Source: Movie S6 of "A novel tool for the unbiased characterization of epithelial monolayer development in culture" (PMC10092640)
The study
The authors measure the three-dimensional architecture of cultured epithelial cell layers, mainly MDCK (dog kidney) cells, with an image analysis tool they wrote, and ask how cell density, time and access to the substrate affect how cells arrange along the apical-basal (vertical) axis.

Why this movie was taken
Most experiments seeded dissociated single cells; here MDCK cells were seeded as clumps, so that some cells start above others while free substrate is still available around them. No drug treatment is described. It is a live XZ reconstruction (side view) made from confocal stacks; the substrate should be at the bottom. The display is greyscale with signal dark on a light background. The marker is not stated for this movie; it is probably the membrane dye CellMask Orange, used in the paper's other live imaging, where z-spacing was 1 µm. One frame every 10 min, 51 frames (about 500 min); time since seeding at the first frame is not given. Single panel, no printed clock or scale bar.

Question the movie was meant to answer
When cells arrive as a clump and free substrate is available, what happens over time to the positions of the cells, including those that start higher up?

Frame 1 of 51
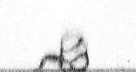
MDCK cells are kidney epithelial cells that adhere to the substrate through integrins and to each other through E-cadherin junctions. They normally settle into a single layer with free apical surfaces facing the medium. In a clump, these two adhesions may compete: upper cells are held by neighbours but have no substrate contact, while cells at the edge can crawl onto bare surface. In other MDCK work, cells on uncoated coverslips, where substrate adhesion is weaker, tend to pile up rather than cover the surface (PMC11008847). The experiment asks whether free substrate lets the stack resolve into a monolayer, with the upper cells working their way down.

At the start, the clump is still multilayered but its base has attached. The signal, probably a membrane dye, outlines a low, domed cell already anchored on one flank, with a sloping free edge that suggests early spreading. Beside it stands a column about two and a half times as tall, where a narrow cell and a rounder one appear to touch the substrate. Slanted membranes above them mark at least one, probably two, cells resting on other cells. The column's steep, bulging outer side suggests that its basal cells have spread little. The topmost outline is faint, perhaps from signal loss with depth, so the upper cell count is uncertain. Bare substrate lies on both sides, so room to spread is available.

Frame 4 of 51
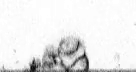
The clump is rearranging mainly at its free flank and has not yet become a single layer. The low flank cell first flattens, and a thin band of membrane extends along the substrate beyond it, consistent with a lamella crawling onto free surface. Its smooth dome then gives way to taller, irregular membrane, with a separate dense patch farther out. These are probably actin-driven ruffles, though a neighbouring cell entering this optical section could look similar.

In the column, the cell in the middle now forms a wedge whose narrow foot reaches the substrate, as the faint membrane that seemed to close off its base has disappeared. The narrow basal cell noted earlier may therefore have been this cell's foot, or it may have left the section. The top cell has rounded and its upper limit sits slightly lower, but it still rests on the wedge. Cortical tension with little substrate adhesion could explain its rounding. The opposite basal cell remains steep-sided, so spreading is lopsided.

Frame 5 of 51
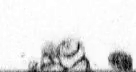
The stack is still held together, with its upper cell yet to reach the substrate. That cell and the boundary beneath it sit slightly lower, while the wedge cell keeps its narrow foot on the substrate. The steep basal cell now slopes outward at its base, a hint that it is beginning to spread and could let its neighbours settle, though one interval cannot establish a trend.

On the other flank, membranes now enclose a pale compartment above a low, arched boundary. The tall membrane I read as ruffling may instead be a second cell overlying or entering beside the flat one. The outer patch has faded, as a transient protrusion or a structure leaving the section would.

A rounded body stained throughout has appeared on bare substrate, apart from the clump. It is probably a cell that drifted or moved into this plane. Dye-filled contents could mean a damaged or dying cell, but a grazing cut through surface membrane could look similar.

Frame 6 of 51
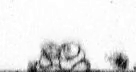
The wedge cell is gaining substrate contact. Its narrow foot has opened into a broad base, with one side membrane now running almost straight down to the substrate and the other meeting the neighbouring basal cell, whose dome is slightly lower. Integrin adhesion and actin-driven spreading at the base could produce this, although a shift in the section could also widen the foot. The upper cell is rounder and its lower boundary sits a little deeper in the wedge cell, continuing its small descent. It is still fully supported by other cells, so it may be sinking passively as its support broadens.

On the opposite flank, the pale compartment is now a triangular cell close to the substrate, with membrane-rich material leaning over it, so this side also looks layered. The outer patch has darkened again, so its earlier fading was not a lasting withdrawal.

The isolated body now has a smaller dense core and faint lobes facing the clump. Blebbing of a damaged cell is possible, but so is movement through the optical section.

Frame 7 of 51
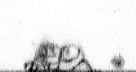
The steep basal cell is now spreading onto free substrate: its bulging outer wall has become a straight slope, and its foot reaches slightly farther out. This strengthens the hint in frame 5 and fits new adhesions at its edge pulling the cortex down and outward. The wedge cell keeps its broad base, so its wider foot was not a one-frame effect. Above it, the upper cell's underside is again a little lower and flatter, and it continues to settle while still carried entirely by its neighbours.

On the other flank, the outer patch extends farther along the substrate, probably a protrusion advancing. The triangular cell's clear outline has given way to dense, streaky membrane, with a pale space now beside the column. Folded or ruffling surface cut at a grazing angle could explain this, so I cannot tell whether the layered cells there have exchanged places.

The isolated body is rounder and less dense, without lobes, so progressive blebbing looks less likely.

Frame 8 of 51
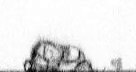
The clump is more stacked than the earlier flank views showed: two pale cell compartments, separated by an upright membrane, now sit side by side above smaller basal profiles on the flank that had looked streaky, which now stands taller than the column. Several cells could hardly assemble there in ten minutes. More likely, cells moved through the section, which now cuts their interiors rather than grazing folded surface. This weakens my ruffling explanation and means that spreading has not yet thinned this side. The outer patch is now a closed, ring-like profile, so it may be a small cell or rounded lobe rather than the advancing protrusion I suggested.

In the column, the upper cell keeps sinking: its top and its flattened underside both lower slightly while the substrate stays level, and the wedge cell beneath it is now low and broad. It probably rides down as its support spreads. The outer basal cell bulges again and its foot has hardly advanced, so its spreading has paused.

The isolated body is smaller and fainter, perhaps leaving the section.

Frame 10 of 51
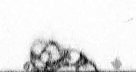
The two flanks are now behaving differently: one basal cell is spreading again while the opposite side stays stacked. On the column side, the outer basal cell's foot advances in both intervals, and its steep bulge becomes a long slope, so the pause in frame 8 was brief. Traction at new adhesions probably draws this cell outward. The wedge cell beneath the upper cell is flatter, and the upper cell has rounded and sunk a little with its support. It still has no visible substrate contact, so its descent looks passive. Membrane is denser on the outer shoulder, perhaps a small cell or folded surface squeezed between neighbours.

The other flank has not lowered. A rounded cell with a faint free surface now sits at its top, above smaller profiles. Rounding fits cortical tension in poorly anchored cells, but the outlines change so much that cells are probably also crossing the section. The small outer profile stays put without spreading.

The isolated body persists, uniformly stained, so it was not simply leaving the section.

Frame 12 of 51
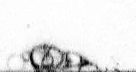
The stacked flank is now settling, with upper cells coming down to lie almost side by side. The rounded cell at its top lengthens downward as the small basal profile beneath it shrinks and disappears, and by frame 12 its lower end is close to the substrate. Its tall neighbour also descends, while the central cell first enlarges, then narrows into a wedge between them. The flank's summit drops over both intervals, supporting real flattening, though the vanished cell may simply have left the section. Basal spreading and cell intercalation could open room below, but a dense membrane band still underlies these cells, so substrate contact is unproven.

In the former column, the upper cell sinks further as the wedge cell beneath it thins almost beyond recognition. The outer basal cell is flatter, with little further advance of its foot; patches beyond it could be thin protrusions or fragments.

The isolated stained body has gone, suggesting it was loose. A faint, rounded profile appears beside the other flank, perhaps a swollen bleb or poorly attached cell.

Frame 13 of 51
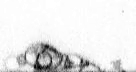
The stacked flank is rearranging sideways rather than sinking further. The central wedge becomes a large, round, densely outlined cell just above the basal membrane band, while the outer cell shifts outward and its underside lifts, leaving a pale gap beneath it. The cell on the inner side is squeezed into a narrow crescent. The central cell may be pushing its neighbours apart as it intercalates low in the clump. Cortical rounding, including before division, or a shift in the section could give the same profile. The summit has not dropped further, so my frame 12 reading of cells coming down side by side was premature.

On the other flank, the basal cell's foot creeps slightly outward, consistent with continued spreading, and the column's upper cell beside it sinks a little again, so the two flanks still differ. The faint rounded profile outside the stacked flank persists. A streaky, diffusely stained body on the bare substrate is probably a loose cell or fragment that moved during the scan.

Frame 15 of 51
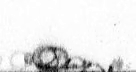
The stacked flank is remodelling inside without yet becoming a monolayer. The low round cell of frame 13 is replaced by two pale profiles, then by a large one higher up and a small triangular one tucked at its base, while the outer cell's pale interior narrows and vanishes. Neighbour exchange or movement through the section could do this; the unequal outcome gives little support for my division suggestion. The large pale space now has a broad grey rim, so it may be a nucleus surrounded by internalised dye, and I may have counted some such spaces as whole cells. The summit sinks slightly, but dense membrane still underlies the flank.

The opposite basal cell's foot advances mainly in the first interval, when the neighbouring faint profile barely moves, favouring real spreading. The column's upper cell is flattening beside it: its top lowers in both intervals while its underside hardly moves, so it remains just above a thin basal layer.

The streaky body has held its place, so it may be attached; a new upright membrane-rich structure between it and the foot could be its protrusion or another cell's edge.

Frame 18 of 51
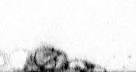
The stacked flank is gaining a foothold on its outer side without getting lower. The outermost material, which sat above a pale gap, reaches the substrate by frame 17 and slopes outward to a dense foot by frame 18. This is probably a cell gaining adhesion and starting to spread, although a neighbouring cell entering the section could fill the gap too.

Inside this flank, the small basal compartment enlarges briefly, then loses its clear outline. Grey texture replaces most of the large pale space, while a rounded outer membrane persists. That supports a nucleus giving way to dye-containing cytoplasm as the cell moved through the section. The summit shows no net descent, so the stack persists.

On the opposite flank, the basal cell thins while its foot barely advances. The column's upper cell lowers slightly, but dense material beneath it obscures any substrate contact.

The streaky body and upright structure vanish, so stable attachment, which I suggested earlier, now looks unlikely.

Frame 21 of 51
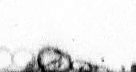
The stacked flank is becoming a smooth, rounded mound, which looks more like compaction than spreading. Its larger cell is at first grey and textured, then opens to a pale interior; by frame 21 one continuous, dense outline encloses it and its inner neighbour. The upright boundary between them, which had almost reached the base, becomes oblique, leaving the larger cell above small basal profiles. Contact adhesion and cortical tension could round the group this way, but movement through the section could also turn a grazing cut into a clear one. The summit dips slightly only in the last interval, so the layers remain.

The outer material lowers at the end and a gap separates it from the mound. Its foot first creeps outward, then becomes indistinct, so continued spreading is unproven.

On the opposite flank, the basal cell's foot keeps creeping over bare substrate, and a dense body, perhaps another cell, has appeared farther out. The upper cell's pale space shrinks and lies close to the substrate, and the boundary that had underlined it is no longer distinct. It may be inserting into the basal layer, completing a descent that has run since the first frames, though a new rounded basal profile beside it suggests the section has shifted.

The faint profile outside the mound now adjoins a second, so these may be swollen blebs or poorly stained cells.

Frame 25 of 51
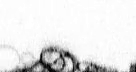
Free substrate is now being occupied from both sides of the clump, while the mound's larger cell stays on top. The outer material closes its gap with the mound by frame 22. Its foot then lengthens along the substrate, with a further advance by frame 25, when a pale compartment, possibly a nucleus, makes it look like a true wedge-shaped cell. This strengthens the earlier case for spreading. Its inner boundary now slants beneath the mound, as if the cell is inserting there while its front adheres outward.

On the opposite flank, the slope lengthens mainly by frame 23, then changes little, and the rounded basal profile loses its outline.

Inside the mound, the small basal profile becomes taller. By frame 25 its boundary with the larger cell is incomplete, so these may be lobes of one cell reaching downward, or two cells cut obliquely. The summit shows no net descent, so spreading at the edges has not yet brought the upper cell down.

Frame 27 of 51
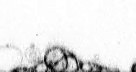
The clump is spreading at both ends, while the upper cell stays on its support. Beside the mound, the outer cell's long wedge resolves into a rounded pale compartment, probably its nucleus, against the mound, with a lower, dense front extending along the substrate away from the clump. The mound and the opposite flank shift the other way, and that flank's foot gains a little bare substrate. A dense body on the substrate beyond this foot keeps its place, so drift of the whole field does not explain these movements. The cells probably travel together as a connected group, with the mound pulled along by the advancing flank or pushed by cells out of the section. The outer cell's boundary beneath the mound is now steeper, which weakens my suggestion that it was inserting there.

Within the mound, the boundary that looked incomplete in frame 25 is now continuous, favouring two adjoining cells over lobes of one. The larger cell rests obliquely on the smaller basal one, perhaps held by cadherin adhesion, and the summit shows no net descent.

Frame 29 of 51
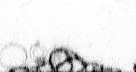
The upper cell may be reaching for the substrate, although it has not yet come down. By frame 29 it tapers into a narrow foot between the outer cell and the small basal cell, where a dense band had closed off its underside. This looks like intercalation: the cell wedges between its neighbours until it can form its own adhesions. The mound's summit holds in the first interval and dips only slightly in the last, within its recent fluctuations, so there is no clear settling. A change in the section could also reveal such a foot, so contact is unproven.

Its supports are changing too. The basal cell first rounds, then becomes lower and wider, while its inner neighbour's steep dome turns into a slope, as if both were spreading under the upper cell. Dense membrane gathers where the three meet, perhaps overlapping contacts.

Away from the mound, the low front now shows its own pale interior and upright boundary, so it may be a separate flattened cell rather than the outer cell's extension, as I read it in frame 27. The opposite flank shortens as the mound shifts toward it, with no clear spreading.

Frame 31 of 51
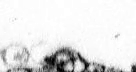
The upper cell's hold on the substrate remains unproven, and it is not sinking. Its narrow foot is still traceable in frame 30 but is lost in dense membrane by frame 31, while the summit shows no further drop. The cell's pale interior shrinks within a thick, blurred rim, which suggests that the section now grazes its edge. The foot may therefore persist out of plane, or the cell may have pulled it back.

Its smaller basal support becomes narrower and rounder, and the inner neighbour stays upright. This weakens my frame 29 idea that both were spreading beneath it.

Dense material that first gathered on top of the outer cell in frame 29, directly under the round profile nearest the mound, thickens in frame 30 and presses against the upper cell; the outer cell's pale interior is then obscured. The outer cell may be bunching its cortex, but as that round profile swells at the same time, the dense material may instead be the stained side of a ballooned cell. Beyond it, the low cell stays flat without a clear advance. The stack therefore persists despite substrate already occupied on both sides.

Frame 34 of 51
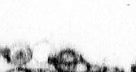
The upper cell is still riding on the clump, now as a rounded body separated from its neighbours. Its interior turns grey and textured in frames 32-33, then a ring-like outline returns over an almost level, dense boundary with the basal cell beneath. No foot reappears below that boundary, which weakens my frame 29 suggestion of intercalation. The summit dips only slightly, while the pale interior of the neighbour on the opposite flank becomes lower and a notch opens between the two cells. Cortical tension could be rounding the upper cell as this neighbour settles, though the changing texture shows that the section is also moving.

The dense material beside it has become a compact knob against the mound, overhanging a paler gap from frame 32. It may be the outer cell with its base pulled in or out of plane, or the dense side of the ballooned cell that adjoins it.

The larger, outer round profile now holds increasingly stained, streaky contents above the flat cell layer. It is more likely a poorly attached cell than an empty bleb; dye entry through damaged membrane is possible. The smaller profile between it and the mound stays empty.

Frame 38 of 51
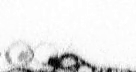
The upper cell is sinking again, now with its support thinning beneath it. The mound's summit drops a little in each interval, and the level boundary under this cell lowers too, until only a thin grey strip of the basal cell remains by frame 38. The inner neighbour also lowers: its notch closes and its flank becomes a longer slope running from the upper cell onto the flat layer. These cells are probably spreading as their cadherin contacts hold the upper cell against them, so it would ride down rather than crawl. A slight downward field shift could exaggerate the thinning, and the basal cell may have slid out of the section. No foot appears, so the upper cell still seems supported by another cell.

Beside the mound, the loose cell's stained contents darken briefly, then fade as one round outline joins them to the dense patch alongside. These probably belong to one large, poorly attached cell, and the fading weakens my suggestion of progressive dye entry.

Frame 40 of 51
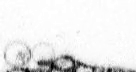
The mound is still flattening mainly through its upper cell, which becomes slightly broader and lower, with its denser cap confined to the side facing the sloping neighbour, consistent with easing tension. That neighbour lowers with it, while the flat cells farther out hold their height or rise slightly, so the descent is a real settling of the mound rather than field shift. Cadherin contact may be coupling the two cells as the neighbour spreads. No foot appears.

Beside the mound, the dense knob loses its compact shape: it drops and lengthens by frame 39, then extends farther by frame 40 as a thin, level shelf. This is more than the sideways shift of the whole clump can explain. The outer cell could be protruding over the flat cells, but the shelf lies along the underside of the empty round profile, so it could equally be the dense side of a ballooned cell, or a different cut through it. Paler material still lies beneath, so it is not advancing along substrate.

The large loose cell stays round while its contents fade further. The empty round profile now shows a clearer outline resting over the shelf, and neither shows any spreading.

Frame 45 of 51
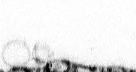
The upper cell is now settling into the layer: its summit loses about a quarter of its frame 40 height, while the flat cells on either side hold theirs, so field shift does not explain the descent. The cell flattens at the top, and by frames 44-45 its pale interior lies close to the lower edge of the view as the boundary beneath it becomes hard to trace. Its sloping neighbour continues to flatten with it. Intercalation and basal spreading could both lower the cell, but substrate contact is still not clearly visible.

The dense shelf does not keep extending. Its inner part fades first, leaving a patch detached from the mound by frame 43, which shrinks into a small cup under the neighbouring round profile. This favours the dense side of a ballooned, poorly attached cell over a protrusion from the outer cell, although a contact seen in changing section could look similar. The large loose profile loses its stained contents by frame 42 yet stays round, consistent with a large bleb or a dying cell that is not joining the layer.

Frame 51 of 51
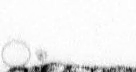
The clump has nearly resolved into a single level layer. The upper cell keeps sinking slowly, its summit edging down over the interval while the flat cells outside it hold their height, so this is real settling rather than field shift. It ends as a broad, shallow dome, and the dense shoulder facing its sloping neighbour eases as that neighbour flattens. Cadherin contacts probably keep the two joined as basal spreading makes room. From frame 46 the upper cell's side walls run to the lower edge of the view with no cell visible beneath, which favours intercalation. Its base lies at that edge, however, so substrate contact is likely but not proven.

The two round profiles never join the layer. The larger stays empty and round. The smaller fills with grainy signal at frame 46, loses its basal cup and shrinks to a small stained body by frame 49, as a collapsing bleb or dying cell might, or one leaving the section.

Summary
MDCK cells hold to the substrate through integrins and to each other through cadherins, so a clump flattens when cells at its edge spread and cells above find room between them. The clump starts with at least one, probably two, cells resting on others (0 min). The column's upper cell sinks from the start: it loses almost half its height by 110 min and about 70% by 240 min, as the wedge cell beneath it broadens and thins and the outer basal cell's foot creeps steadily over bare substrate. The opposite flank stays stacked and rounds into a smooth mound by 200 min. The mound then shifts toward the spreading flank while the field stays still, and flat cells occupy nearby substrate on both sides by 300 min, yet its upper cell remains supported by others and its summit holds level from about 160 to 300 min. A foot-like taper at 280 min is lost by 300 min. The mound then lowers, at a nearly constant pace between about 330 and 440 min and more slowly afterwards, ending as a shallow dome in a nearly level layer at 500 min. Basal spreading, cadherin contact and intercalation probably combine, but the movie labels neither forces nor adhesions. Cells crossing the section make identities uncertain.

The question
The clump resolves from a stack into a nearly level layer over about 500 min, and cells that start higher end lower. The movie answers this largely, for two upper cells. Frames 1-25 show the column's upper cell descending until it lies low beside the basal cells, far more than the slight field shift. Frames 31-51 show the mound's upper cell descending while the flat cells do not. From frame 46 no cell is visible beneath it, which favours insertion into the layer, but its base lies at the edge of the view, so substrate contact is not proven. One section cannot follow every cell or exclude sideways exit. The paper's crowded 600K movie (S5) is a partial comparison: round cells still rest above a covered base after about 890 min. Those conditions differ in more than free substrate, so the movie does not prove that free substrate causes the descent.

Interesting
1. The two upper cells descend on different schedules: the column's sinks at once beside a spreading basal cell, whereas the mound's waits until nearby substrate is covered. A spreading neighbour, contact release or room between basal cells, rather than bare area alone, may limit descent. Confidence is moderate to high for the difference, low for the cause. Full-volume tracking of mosaically labelled cells, with and without free substrate, would test this.

2. The stacked flank rounds into a smooth mound (frames 18-21) while the other side is already low. Cortical tension and cadherin adhesion may compact cells before they spread; weaker substrate adhesion also makes MDCK cells pile up in other work (PMC11008847). Confidence is low to moderate, as the section moves. Imaging myosin and E-cadherin in whole clumps, then partly inhibiting myosin or blocking E-cadherin, would test it.

3. Two round profiles persist beside the clump without joining the layer; one ends large and empty, the other small and stained. They could be blebs, dying cells or poorly attached cells with a dense side. In the paper's Movie S4, one similar profile appears to flatten into the layer only at about 550-650 min while another shrinks, so 500 min may be too short to judge. Confidence is high that they do not join within this section and time, low about their identity. Nuclear, annexin V and membrane-impermeant dyes in full volumes would distinguish these.

